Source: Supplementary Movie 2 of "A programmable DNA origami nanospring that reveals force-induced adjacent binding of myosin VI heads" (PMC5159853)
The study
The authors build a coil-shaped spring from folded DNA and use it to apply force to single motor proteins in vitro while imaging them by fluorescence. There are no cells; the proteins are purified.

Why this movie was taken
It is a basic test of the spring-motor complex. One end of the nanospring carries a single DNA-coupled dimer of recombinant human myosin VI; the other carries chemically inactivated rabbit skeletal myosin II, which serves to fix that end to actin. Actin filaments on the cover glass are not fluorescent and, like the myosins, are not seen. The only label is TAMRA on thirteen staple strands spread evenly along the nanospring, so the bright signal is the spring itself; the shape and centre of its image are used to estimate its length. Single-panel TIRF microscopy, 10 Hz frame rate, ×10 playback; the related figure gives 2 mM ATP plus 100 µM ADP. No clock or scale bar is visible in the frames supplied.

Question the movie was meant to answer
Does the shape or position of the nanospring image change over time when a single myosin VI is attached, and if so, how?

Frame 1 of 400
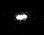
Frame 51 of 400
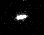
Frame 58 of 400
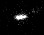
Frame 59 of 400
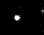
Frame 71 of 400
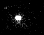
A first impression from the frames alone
Spring is held three times near the same greatest length, with slowing on approach. Three separate holds reach a similar length, a little over twice the image width, and the advance slows before it. The longest hold lasts over 6 s with barely any creep. A load-dependent stall against a spring that resists more as it straightens would give this, but so would a filament end or a fixed obstacle. The movie cannot separate these.

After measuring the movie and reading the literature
Motor stalls repeatedly against its DNA spring
In 3 of 5 stretching episodes a single myosin VI pulled its DNA spring out to a similar greatest length (two clear holds and one brief, possibly still-advancing one), which is the stall the authors already plot and describe; one other episode stopped and let go well short of that length.

The tests that would settle the cause (labelled actin, springs of several stiffnesses, force-calibrated raw images) cannot be run on this file. What follows is one complex and five stretching episodes.

The spring's image is its own ruler: when myosin VI walks away from the fixed end, the round spot becomes a rod. Three of five episodes reach a similar greatest length, a little over twice the relaxed width. Two are clear holds. The middle one lasts 1.5 s and may still have been advancing when the motor let go. Displacements of 4.33, 3.89 and 4.04 px are similar, not equal, and the relaxed position varies by up to 0.37 px between cycles. The longest hold creeps about 0.4 px between halves. A fourth episode settles at about 490-570 nm and releases without reaching the maximum; the fifth is cut off. The long hold also ends with a partial drop before full release. So the limiting length is common, not obligatory.

Slowing on approach is seen in both runs that approach the maximum: gradual slowing fits better than constant speed followed by a stop. In one of them the margin is below that of synthetic controls, and in the other two runs the test is weak. The opening hold's approach is not recorded.

Load-dependent stall is the best explanation, at about 85%. A second complex, with its motor marked by a quantum dot, holds twice at similar but not identical positions, although its approach hardly separates the models. Published traces of further complexes stall near 850-870 nm, and the paper pools 126 stalls at 2.1±0.6 pN. The contour limit lies well beyond the holds. Against a simple reading, the short plateau sits near 0.5 pN, two holds lie below the extension predicted from the paper's average curve, and my speeds at short extension exceed the paper's unloaded value, showing the ruler is poor there. A filament end for this one complex is unlikely, not excluded; the first reader was right that this movie alone does not settle it.

The paper already reports the finding. Figure 2e plots what is evidently this recording, with the holds, the short plateau and the partial drop, and the text describes stretching to about 800 nm, stalling, detaching and repeating. Figures 2f-g, 3c, 4a-b and Supplementary Figs 6c and 7d-e extend it. KIF1A shows the same behaviour on other springs. Nothing assigned here remains new; the mid-length dwell rests on one molecule.

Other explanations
1. Filament end or fixed obstacle on this track (about 8% for this complex). For: similar maximum on one unlabelled filament; ramp-then-stop is not decisively rejected in run 2, run 4 or Movie 5. Against: slowing favoured in runs 2 and 3; stops vary between and within holds; unrelated complexes stall at similar lengths. Not excluded by Movie 2 alone.
2. Spring at its contour limit (about 4%). For: force rises steeply. Against: contour length 1.1 um and calibration past 1,000 nm at over 8 pN. Stiffening contributes to the stall but is not a hard stop.
3. Display saturation making the maxima look alike (under 2%). Against: clipped-Gaussian centre and edges agree, and Fig. 2e, the authors' own fit, shows the same holds.
4. More than one motor engaged (about 1%). Single-handle design; untested in this movie.

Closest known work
PMC5159853 (opened): the source; same recording, same reading. Nothing in the assigned finding is left as new.
PMC13016605 (opened in passages): nearest other paper. KIF1A on nanosprings of different mechanical properties; extension, plateau, release, repeat; stall length from 86 events, with a wide spread of stall forces noted. Differs in motor, track and spring.
PMC11306250 (opened in passages): MYO6 load dependence by tweezers and a calculated monomer stall of about 4.5 pN; no dimer plateaus on a spring.
PMC8908270 (opened in passages): myosin VI stroke size in a trap; no stall plateau.
PMC13384492 (search abstract only, not opened): DNA tensiometer for kinesins.
Earlier myosin VI tweezers stall data (source refs 20, 22): known only through the source's citation.

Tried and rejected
Duplicate or spliced frames: none found. Saturation as the cause of the shared maximum: not supported. Exact equality of maxima: rejected by displacement and edges but not by Gaussian width, and comparable with baseline variation. 'Barely any creep' in the longest hold: weakened. Ramp-then-stop versus slowing with synthetic controls: favours slowing in runs 2 and 3, indecisive in run 4, weak in run 1. Independence of the force-velocity integration: rejected, same assay. First QD edge tracking in Movie 5 was unreliable in dim frames and was replaced by a thresholded centroid. Preferred mid-length: not promoted.

